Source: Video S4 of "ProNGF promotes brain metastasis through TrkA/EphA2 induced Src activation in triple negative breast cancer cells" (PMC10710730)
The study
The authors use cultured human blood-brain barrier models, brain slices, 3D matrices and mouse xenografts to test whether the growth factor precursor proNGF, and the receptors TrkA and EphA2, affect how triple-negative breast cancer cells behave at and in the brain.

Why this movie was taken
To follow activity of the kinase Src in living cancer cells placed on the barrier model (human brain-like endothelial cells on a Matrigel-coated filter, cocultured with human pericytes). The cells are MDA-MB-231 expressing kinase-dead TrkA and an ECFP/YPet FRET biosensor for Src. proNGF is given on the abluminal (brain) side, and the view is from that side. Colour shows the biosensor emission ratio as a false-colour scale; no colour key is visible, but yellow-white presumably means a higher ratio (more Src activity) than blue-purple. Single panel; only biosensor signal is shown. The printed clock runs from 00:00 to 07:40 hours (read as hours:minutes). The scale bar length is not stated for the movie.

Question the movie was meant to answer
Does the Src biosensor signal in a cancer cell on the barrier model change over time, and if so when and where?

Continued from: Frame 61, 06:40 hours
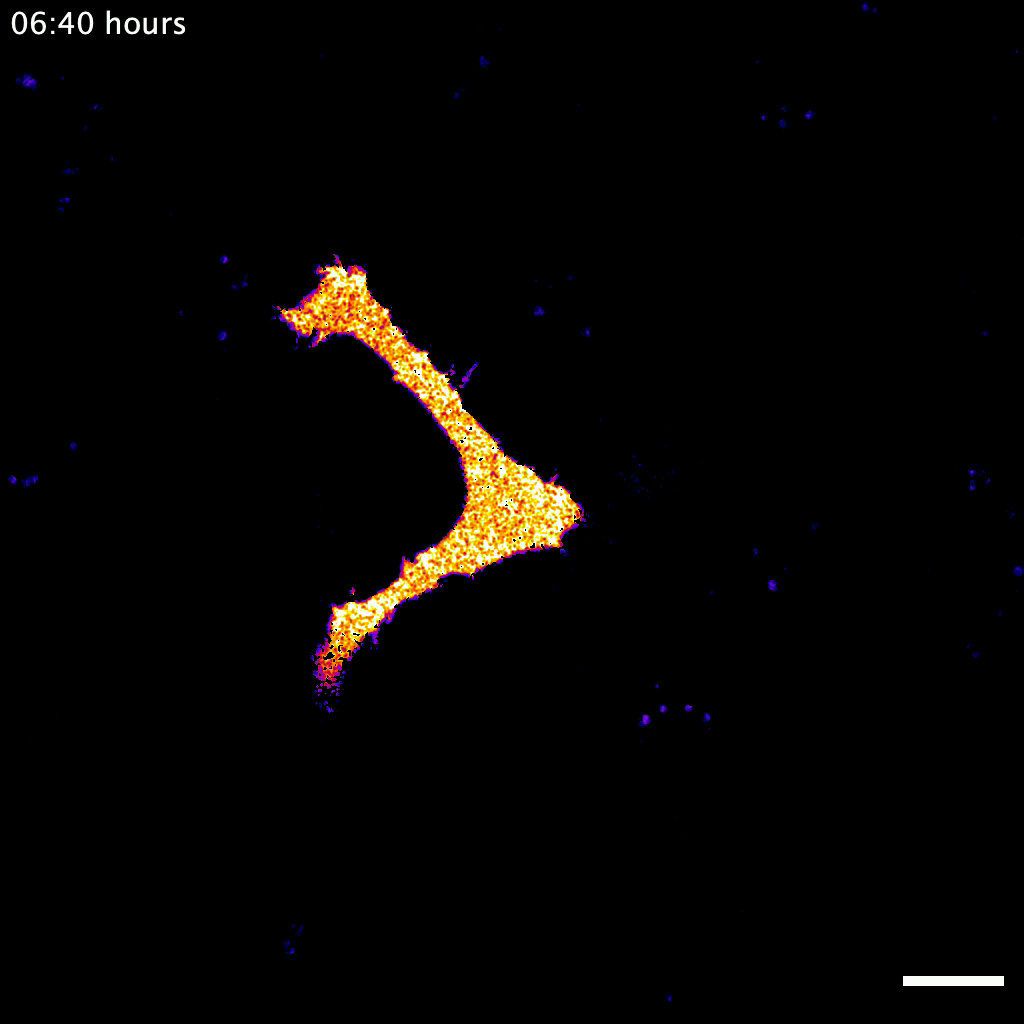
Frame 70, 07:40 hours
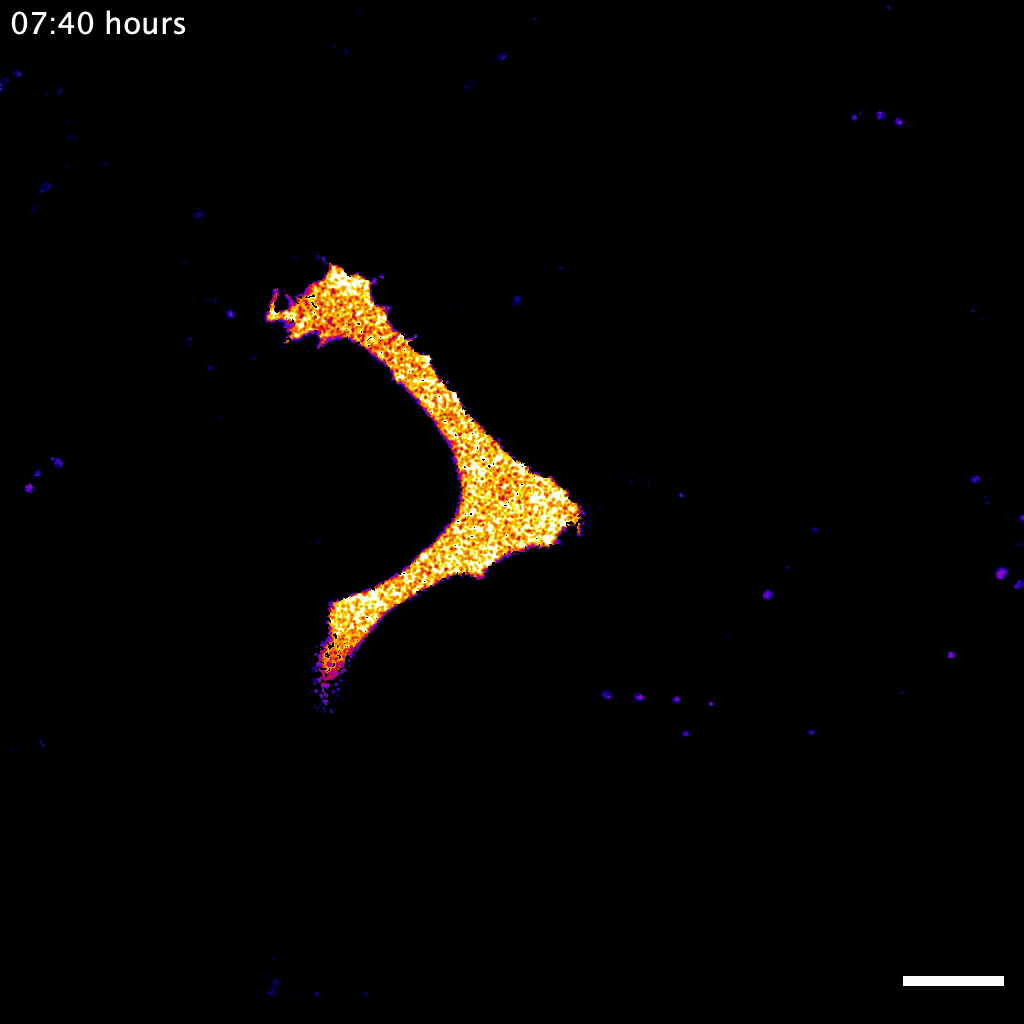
The cancer cell has settled into a stable two-armed shape and now explores mainly at the end of its fan-bearing arm. The pointed corner there thins and reaches slightly further by 07:20, when a short side spur appears at its tip; by 07:40 this is an upright, filopodium-like branch, while the edge between the corners fills in, probably with branched actin. The lateral process is fainter at 07:00 and gone by 07:20, fitting a retraction fibre that let go. The long arm loses most of its fine spikes and its shaft thickens slightly, yet its patchy, low tip holds position.

The ratio in the fan and adjoining shaft is about 5% lower at 07:20 and back by 07:40. That is no larger than earlier swings in the fan, so it is not evidence that Src changed with this reshaping. The body and long-arm swelling stay high.

Overall, a patchy ratio became regional, then high almost cell-wide from about 04:00, with the neighbour's haze fading as it rose, so Src activation and a shift in focus are both plausible. The footprint in this plane has grown about threefold. A luminal-view movie, apparently of the same field, still shows a closed, rounded profile over the body's fixed end, so the cell may straddle the barrier or lie beneath another cell. Completed crossing and proNGF dependence are not shown.

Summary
A metastatic cancer cell must remodel adhesions and actin to work its way through brain endothelium, and Src is a kinase known to help drive that turnover. Here one MDA-MB-231 cell with kinase-dead TrkA changes from a compact, elongated shape (00:00) to a branched one (02:00), and its footprint in this plane grows about threefold by 07:40. Its forked tips fuse into a fan (03:40), probably through branched actin. The fan-bearing arm lengthens away from the dim neighbour until about 05:40, then mainly reshapes its end. The other arm straightens, probably under actomyosin tension, and its tip holds position late on. The body hardly moves, so the cell elongates without clear net migration.

The biosensor ratio begins patchy and intermediate, gathers in the body and some tips by 02:00–02:40, and rises almost cell-wide by 03:40–04:00. It then stays high, apart from lower values at the long arm's tip and at some new protrusions of the fan.

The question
The biosensor signal does change. It is scattered at 00:00, regional at 02:00, raised almost cell-wide at 03:40, and still high at 05:40 and 07:40. The body and shafts hold the high signal, while the long arm's tip switches from high at 03:40 to patchy and low afterwards. What this says about Src is less certain. When the cell brightens (02:20, 03:40, 04:00) the neighbour fades, and when it dips (03:00–03:20) the neighbour's haze returns, so a moving focal plane probably explains part of the cell-wide rise. The strong, local rise of the long arm's tip at 02:20 is harder to explain that way. No mutant biosensor, colour key or untreated cell on the barrier is shown, so neither proNGF dependence nor an EphA2 route can be judged here. In the paper's separate companion movies, without the barrier, signal climbs in one proNGF-treated control cell and not in one EphA2-depleted cell. That fits such a route, but with one cell each and different settings.

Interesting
1. The end that stays fixed lies partly under a rounded profile in the luminal-view movie, apparently of the same field, while the growing arms are absent there. This cell may have pushed arms to the abluminal side while its body remains luminal, or a second cell may sit above it. In other brain endothelial models, triple-negative breast cancer cells can pass through the endothelial cell itself (PMC6433661). Confidence is moderate for the shared field and low for one straddling cell. Test with z-stacks, a membrane and nuclear label, and a marked barrier. Contact repulsion, which EphA2 drives in some cancer cells (PMC5355957), is less favoured: the cell reaches a process to the neighbour's edge at 02:40 and points more at it at 03:20.

2. The long arm's tip loses its high ratio after 03:40 yet holds position, just as the rest of the cell gains signal. It may have left the focal plane, perhaps dipping into the matrix or a filter pore, or a mature adhesion might need less Src. The change is clear; its cause is uncertain. Test with z-stacks, labelled paxillin and a marked barrier.

3. New protrusions are often low first and high later (01:40–02:00 and 06:20–06:40), though the 04:40 knob was high while advancing. In endothelial cells Src falls at the edge some 10–15 minutes before protrusion (PMC4531316), and in adhering cancer cells it rises within seconds of adhesion assembly (PMC4935953). Images every 20 minutes cannot order such events, and thin tips give weak signal, so confidence is low. Test with faster imaging, a mutant biosensor, paxillin and acute Src inhibition.

